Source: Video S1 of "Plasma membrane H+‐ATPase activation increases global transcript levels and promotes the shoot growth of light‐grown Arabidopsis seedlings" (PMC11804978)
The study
The authors use pump mutants and Fusicoccin-A (Fc-A), a fungal toxin that irreversibly activates the plasma membrane H+-ATPase, to study what the pump does to shoot growth and gene expression in green Arabidopsis thaliana seedlings.

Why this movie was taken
It is the live calcium imaging part of the study. Seedlings (7 days old, p35S:GCaMP3 in Col-0) were kept in the dark overnight, then filmed with a fluorescence stereomicroscope focused on the hypocotyl. Grey level is GCaMP3 fluorescence, brighter when cytosolic calcium rises. Left panel: seedling given 0.1% ethanol (EtOH, solvent control). Right panel: seedling given 30 µM Fc-A. Liquid medium was applied gently next to the seedling, avoiding mechanical contact. Imaging started at application, so there is no pre-treatment period. The clock runs from 00:00 to 40:00; it is printed with "sec" but the legend gives min:sec. There are 81 frames, so about 30 s apart. Scale bar 200 µm.

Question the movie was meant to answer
Does cytosolic calcium in the seedling differ over time between Fc-A and ethanol treatment, and if so, when and where?

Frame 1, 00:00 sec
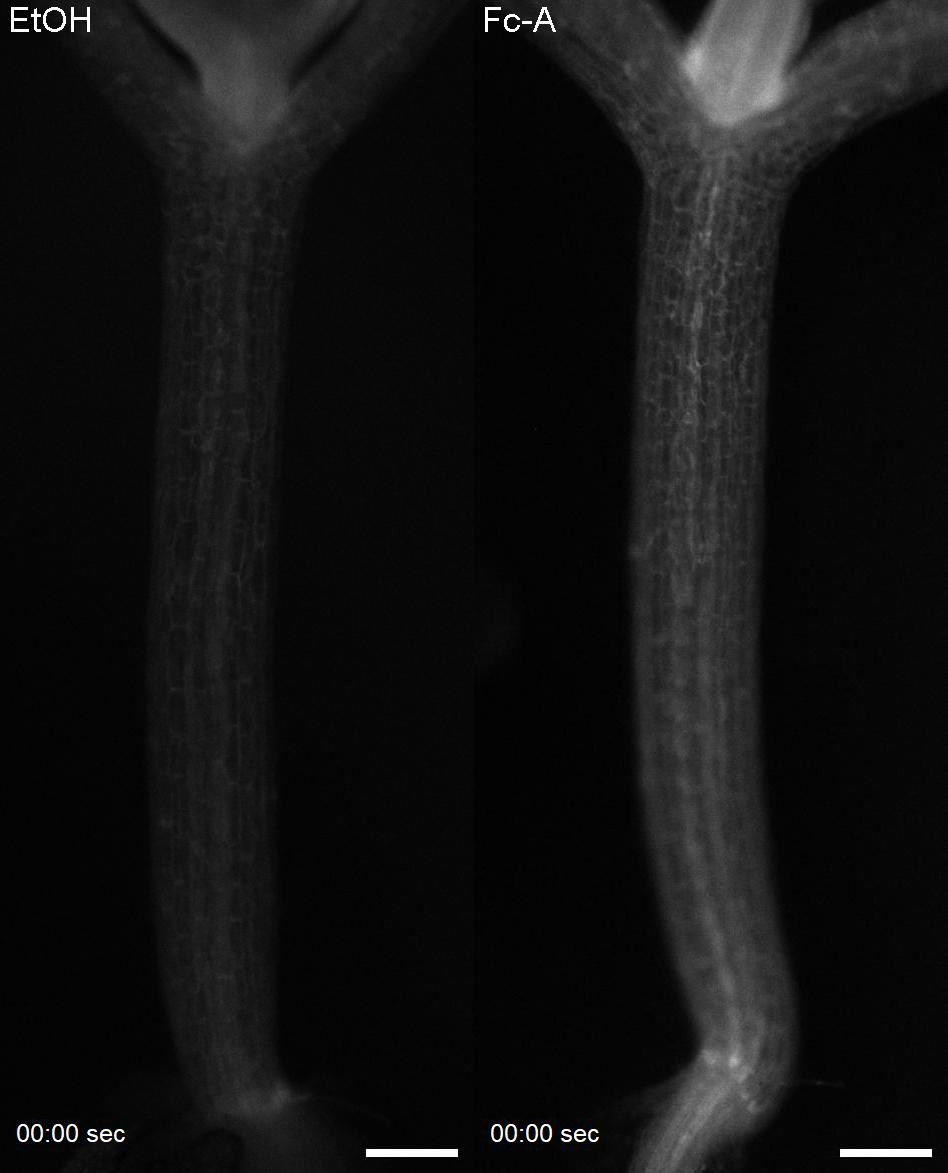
Each seedling's hypocotyl carries a central vascular strand, wrapped in cortex and epidermis, between the root and the shoot apex with its cotyledon petioles. Its cells are mostly vacuole, so GCaMP3 in their thin peripheral cytosol outlines them as a mesh. From other work, plasma membrane H+-ATPases pump protons into the wall, acidifying and loosening it while hyperpolarising the membrane, which drives ion uptake. Fc-A locks the pump on by irreversibly stabilising 14-3-3 proteins on its phosphorylated C-terminus (PMC8470340). Calcium is normally kept near 100 nM in the cytosol by Ca2+-ATPases and exchangers, against a steep inward gradient. The experiment asks whether forced pumping disturbs that balance.

At application, the ethanol hypocotyl is evenly dim, with only the young-leaf base standing out. The Fc-A seedling is already about twice as bright, along the whole hypocotyl as well as in the young leaves, a central file that is probably vascular, and the hypocotyl-root junction. Without a pre-treatment period, this could reflect reporter level, tissue thickness, focus or handling as well as a very early response. The useful comparison is therefore each seedling's change from its own start. GCaMP3 is also pH-sensitive, so a cytosolic pH shift from pumping could contribute to later changes.

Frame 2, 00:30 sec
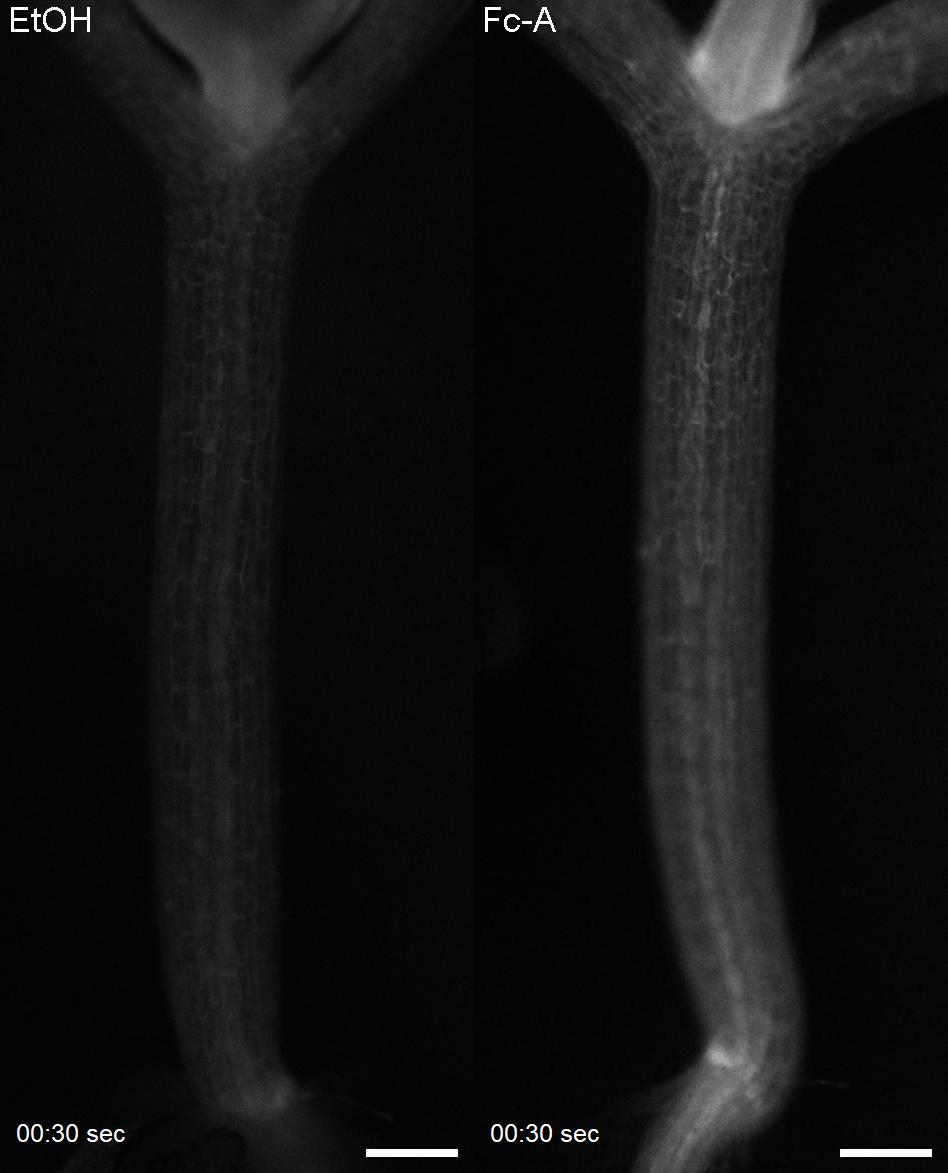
Neither hypocotyl has mounted an organ-wide calcium response in the first half minute. The ethanol seedling stays at its dim starting level, and in the Fc-A seedling the young leaves, cortical mesh and central file remain close to where they began.

The one local change is at the Fc-A seedling's hypocotyl-root junction. A small group of cells on the inner side of the bend brightens, while the bright spot beside it, at the base of the probable vascular file, fades. This could be a brief cytosolic calcium rise in some cells as others recover, perhaps triggered by wetting or flexing. However, the seedling also shifts slightly, so a change of focus could contribute.

I would not assign this to the pump yet. Fc-A probably needs longer to cross the cuticle and wall and activate enough H+-ATPase across the tissue, and the signal neither spreads up the hypocotyl nor has a pre-treatment baseline.

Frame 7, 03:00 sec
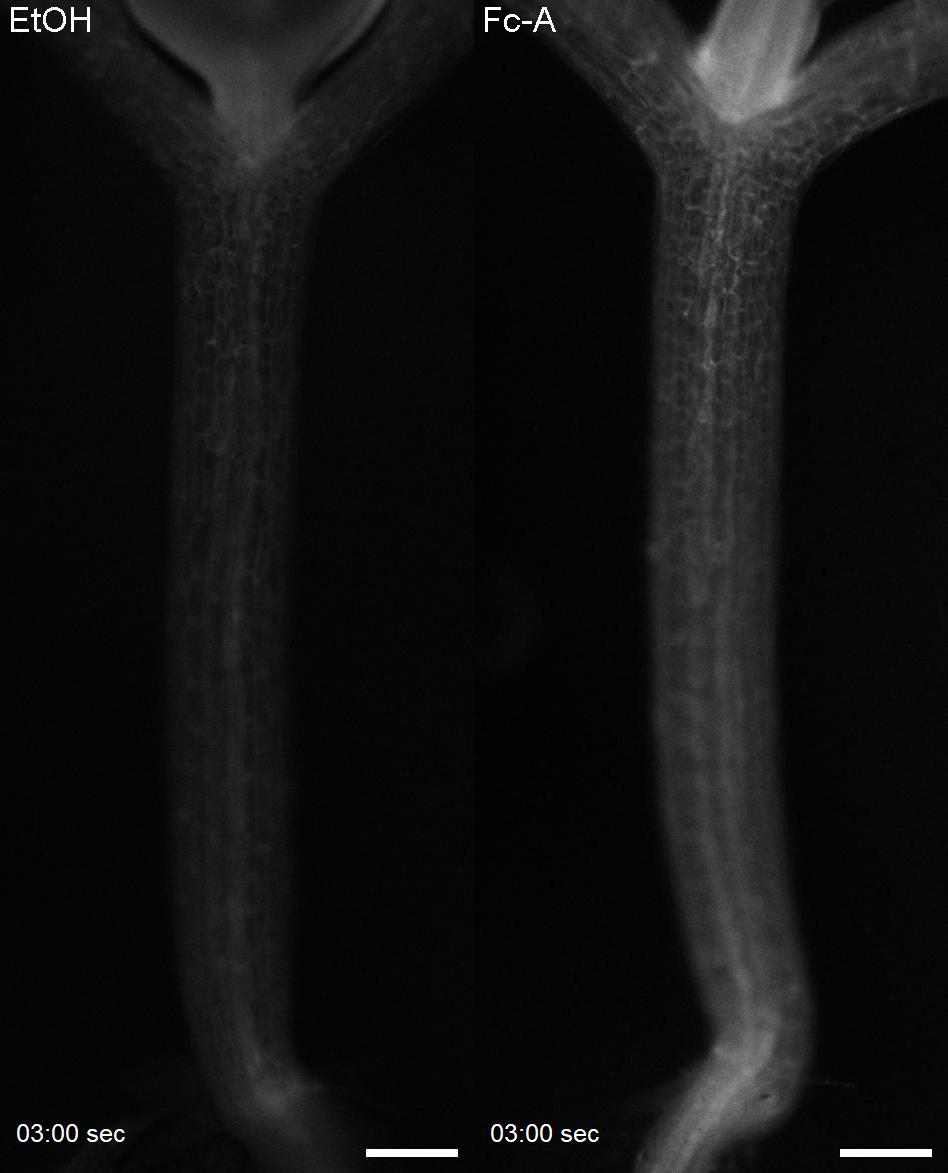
The Fc-A hypocotyl still holds its cytosolic calcium near its starting level after three minutes, with no wave or sustained rise along the organ. The only clear change is at the hypocotyl-root junction. There, the bright cells on the inner side of the bend stay bright until about 01:00, dim by 01:30 and no longer stand out by 02:00, leaving a weaker, broader glow across the junction.

A rise and fall within about two minutes would suit a brief local calcium entry, perhaps from wetting or bending, followed by removal through Ca2+-ATPases and exchangers. The seedling also shifts and its base looks softer, so these cells may instead have moved out of focus.

The ethanol seedling stays dim, with only small shifts in which cells are sharp. Fc-A may already be activating pumps, since GCaMP3 does not report proton export directly, but any such activation has not yet visibly raised calcium across the hypocotyl.

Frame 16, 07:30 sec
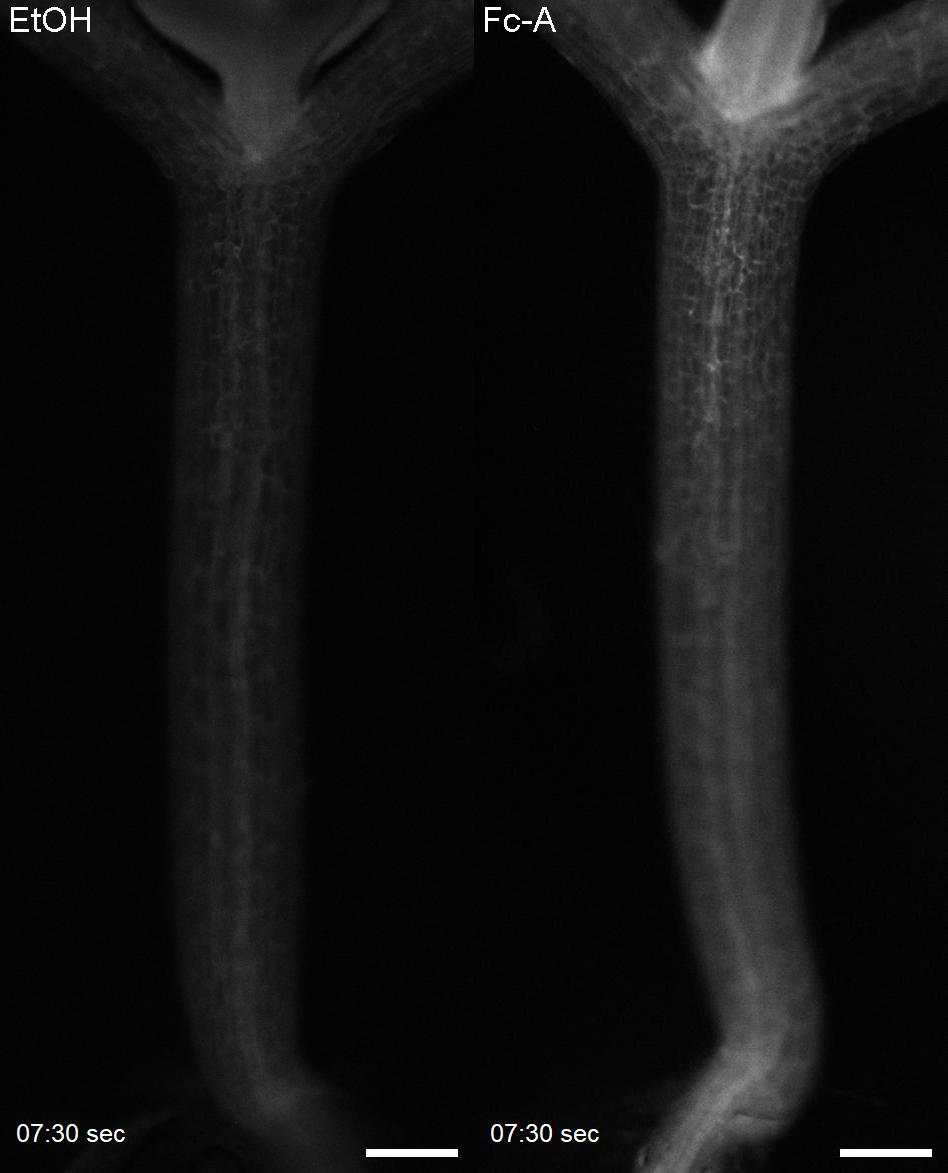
Both hypocotyls now begin to brighten, the ethanol control included, so the earliest broad rise cannot be credited to Fc-A. The ethanol seedling starts at about 05:00-06:00 along its whole length, and by 07:30 it is about 27% above its start in the upper hypocotyl and 11% in the lower. The Fc-A upper hypocotyl recovers from a small early dip and reaches about 13% above its start, while its lower third stays about 6% below it. Light summed across the organ changes in both, so focus alone is a poor explanation, although both seedlings have slipped sideways and the liquid is still settling.

A modest rise in cytosolic calcium is plausible. In other work, blue light raises cytosolic calcium in dark-kept Arabidopsis seedlings through phototropins (PMC4915525), and these plants left darkness for blue excitation and a new wet surface. Those stimuli are common to both seedlings. No front travels along either hypocotyl.

Pumps may already be active in the Fc-A epidermis. Hyperpolarisation would increase the force drawing calcium inward, but entry also needs open channels, and Ca2+-ATPases and exchangers could offset a modest leak.

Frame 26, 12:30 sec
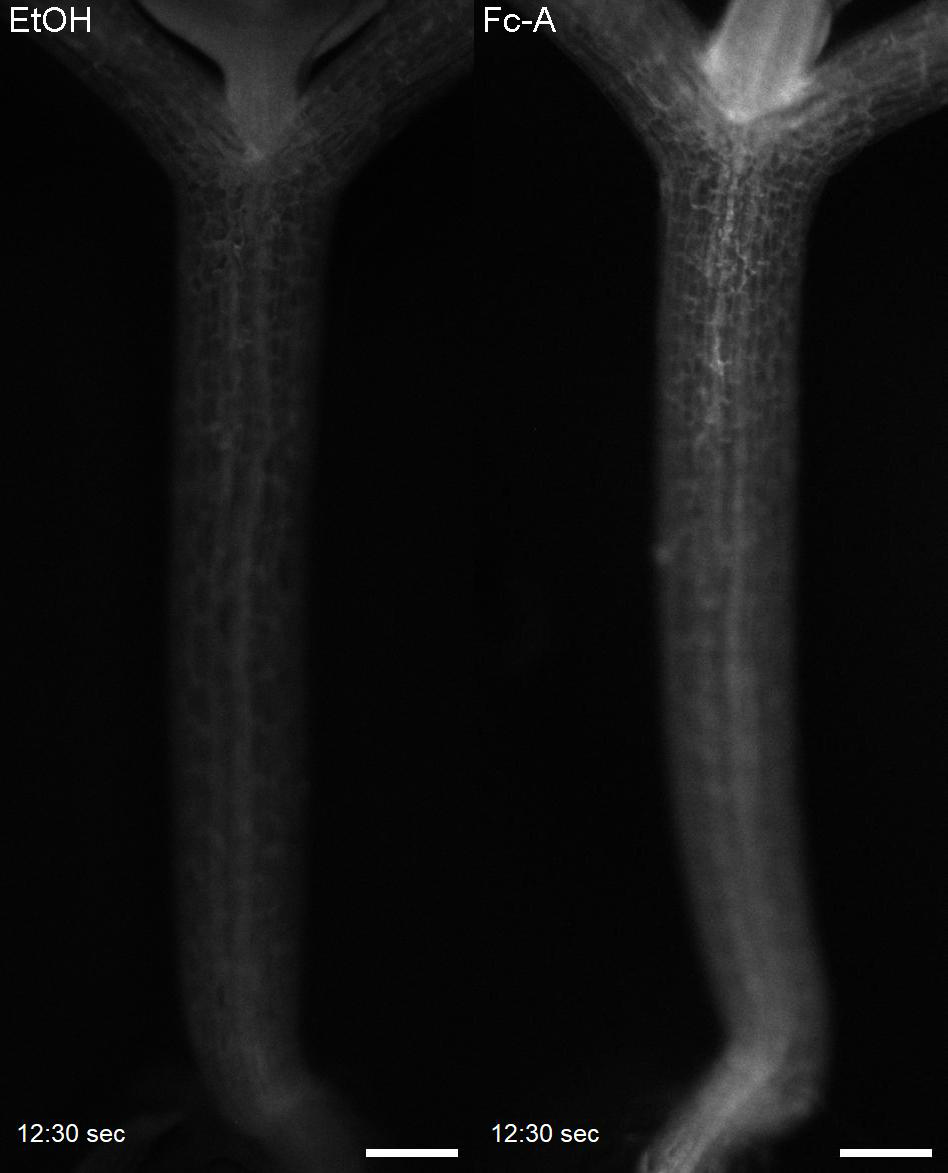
Single cells in the Fc-A upper hypocotyl now fire brief calcium pulses on top of a slow general rise. At 08:00 one stretch of the probable vascular file, about 0.5 mm below the node, flares by nearly half relative to its surroundings, halves by 08:30 and is gone by 09:00, while neighbouring cell outlines keep the same sharpness. The same stretch flares again, more weakly, at 12:00-12:30. A cell farther down the file pulses at 11:30, and single cells on the epidermal flank pulse at 10:00 near the node and at 12:00 about 0.95 mm down. Such local, short events fit calcium entering one cell and being cleared by Ca2+-ATPases and exchangers far better than a focus shift.

The broad rise is still shared. The ethanol hypocotyl climbs faster, to about 55% above its start near the shoot and 17% toward the root, while the Fc-A upper hypocotyl reaches about 26%, its middle 14%, and its base has only just turned upward. A response to light or wetting could explain a gain common to both.

Hyperpolarisation-activated calcium channels, known from other plant cells (PMC7312177), could link locked-on pumps to these pulses, but the movie does not report membrane potential.

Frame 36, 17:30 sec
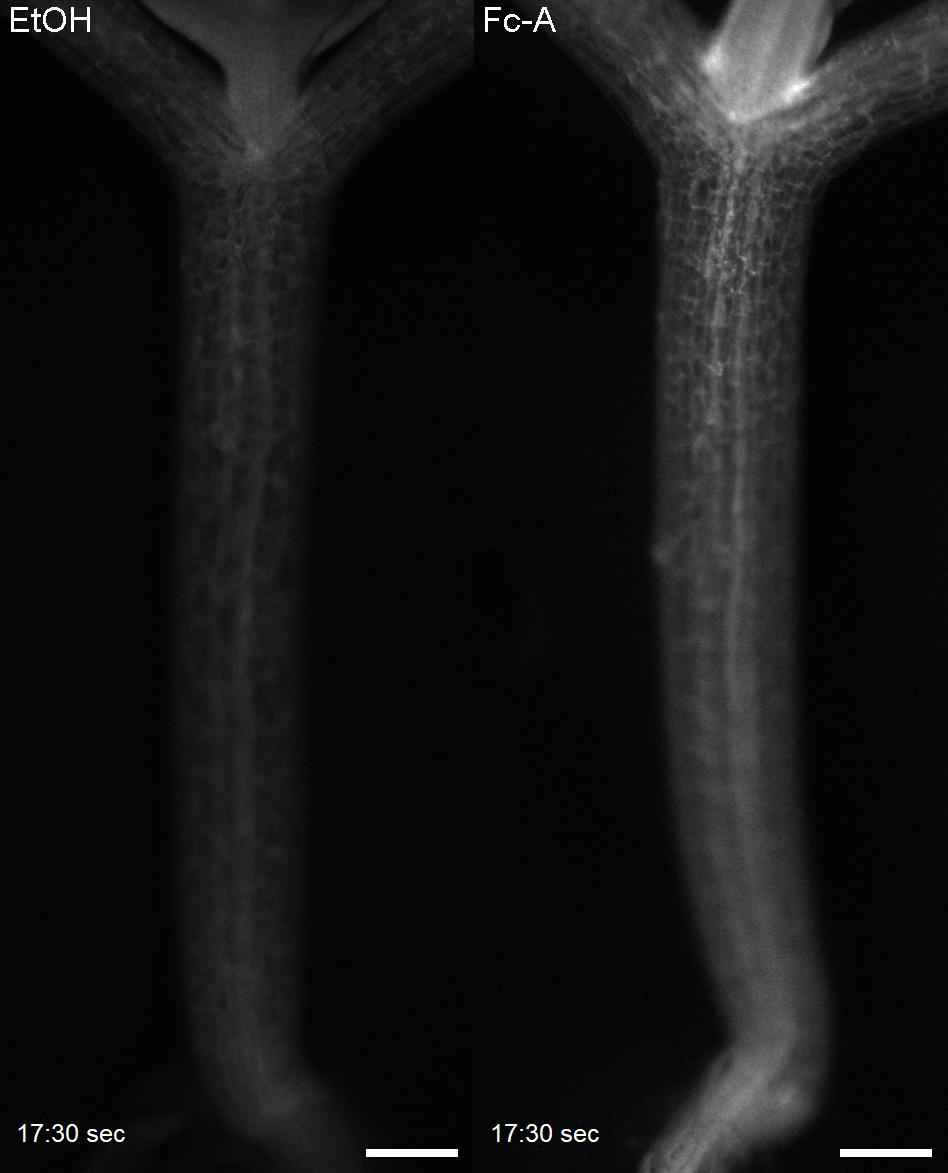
Cytosolic calcium in the Fc-A seedling probably rises at the shoot apex, in small groups of cells flanking the base of the young leaves. These spots strengthen around 16:00-16:30, and the one beside the cotyledon petiole is brightest at 17:00-17:30. Their paired position suggests stipules or leaf-base margins. The ethanol apex shows no counterpart, though it may lie at a different focal depth.

Brief pulses continue in single cells. A small curved group about 0.3-0.4 mm below the node brightens around 15:00-15:30, and a cell on the epidermal flank about 0.2 mm down lights up at 16:30 and fades within a minute. Similar short flares with sharp neighbours favour real pulses over movement.

Beneath them, the two hypocotyls now part. The ethanol seedling levels off near 60% above its start at the top and 20% at the base, as if its early response has run its course. The Fc-A hypocotyl keeps climbing, from about 26% to 41% in its upper part and from near its start to about 10% above it in its lower third. A continuing rise without a plateau is what sustained pumping and steady calcium entry would give, although a pH effect on GCaMP3 remains possible.

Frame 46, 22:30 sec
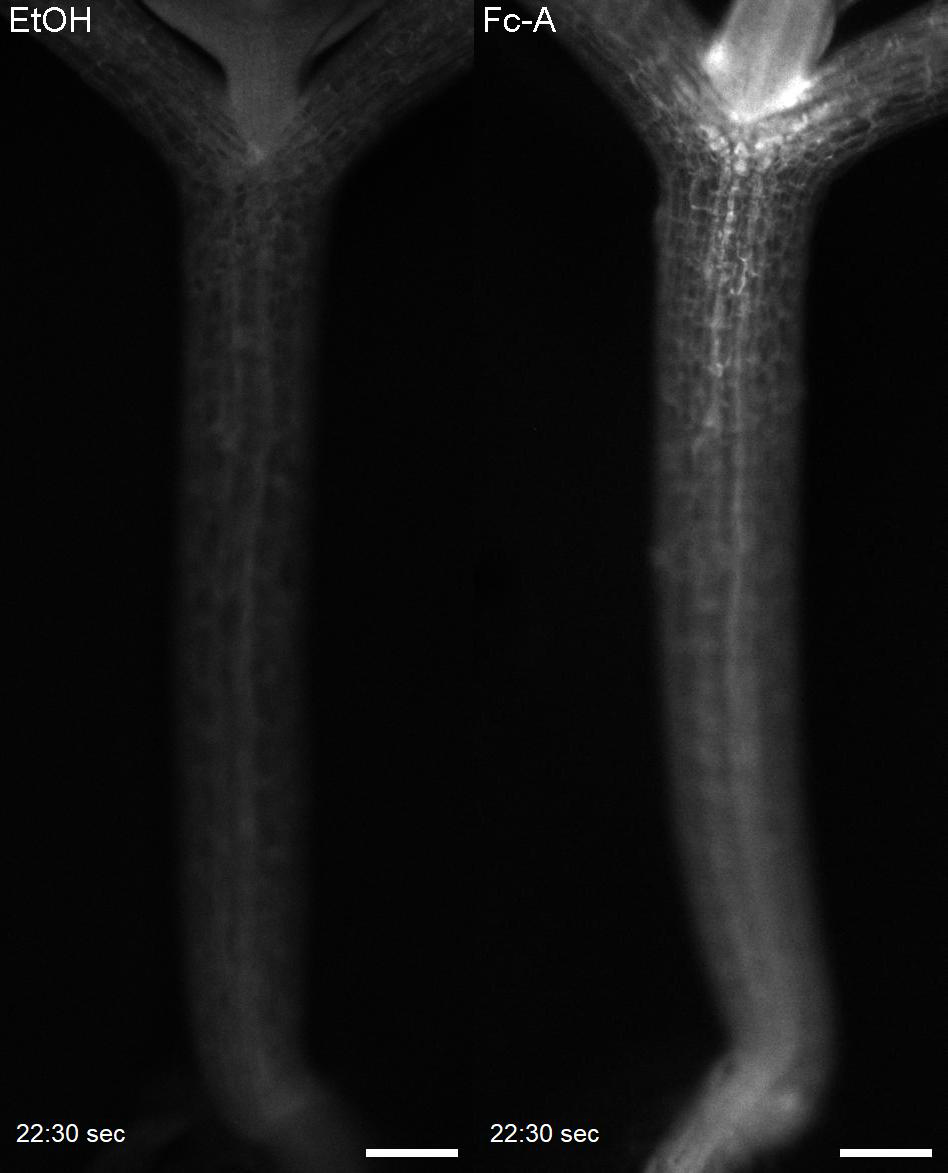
Cytosolic calcium now rises sharply across the Fc-A seedling's shoot apex, spreading from the leaf base into the node. Cells at the base of one cotyledon petiole, beside the stronger leaf-base spot, climb from about 21:00, and by 22:30 the rise spans the node, the other petiole base and the top of the hypocotyl. Cell outlines there were already sharp at 17:30, so focus is a weak explanation, and the ethanol apex shows no such step. The order suggests that calcium entry or release in one group triggers its neighbours, although toxin reaching successive cells could look similar.

Epidermal cells on one flank of the hypocotyl also fire. They brighten about 0.45 mm below the node at 18:00-18:30, 0.55 mm at 19:00 and 0.65 mm at 20:00, a downward sequence of roughly 2 µm per second if the cells are coupled, though independent pulses could fall in this order by chance. The vascular-file stretch 0.5 mm down flares again at 18:00-19:00, and the curved group at 0.3-0.4 mm at 22:00-22:30.

The slow rise reaches the whole organ. The Fc-A upper hypocotyl goes from about 41% to 62% above its start and the lower third from 10% to 17%, while the ethanol hypocotyl does not rise. A pH effect on GCaMP3 could still contribute to the slow part.

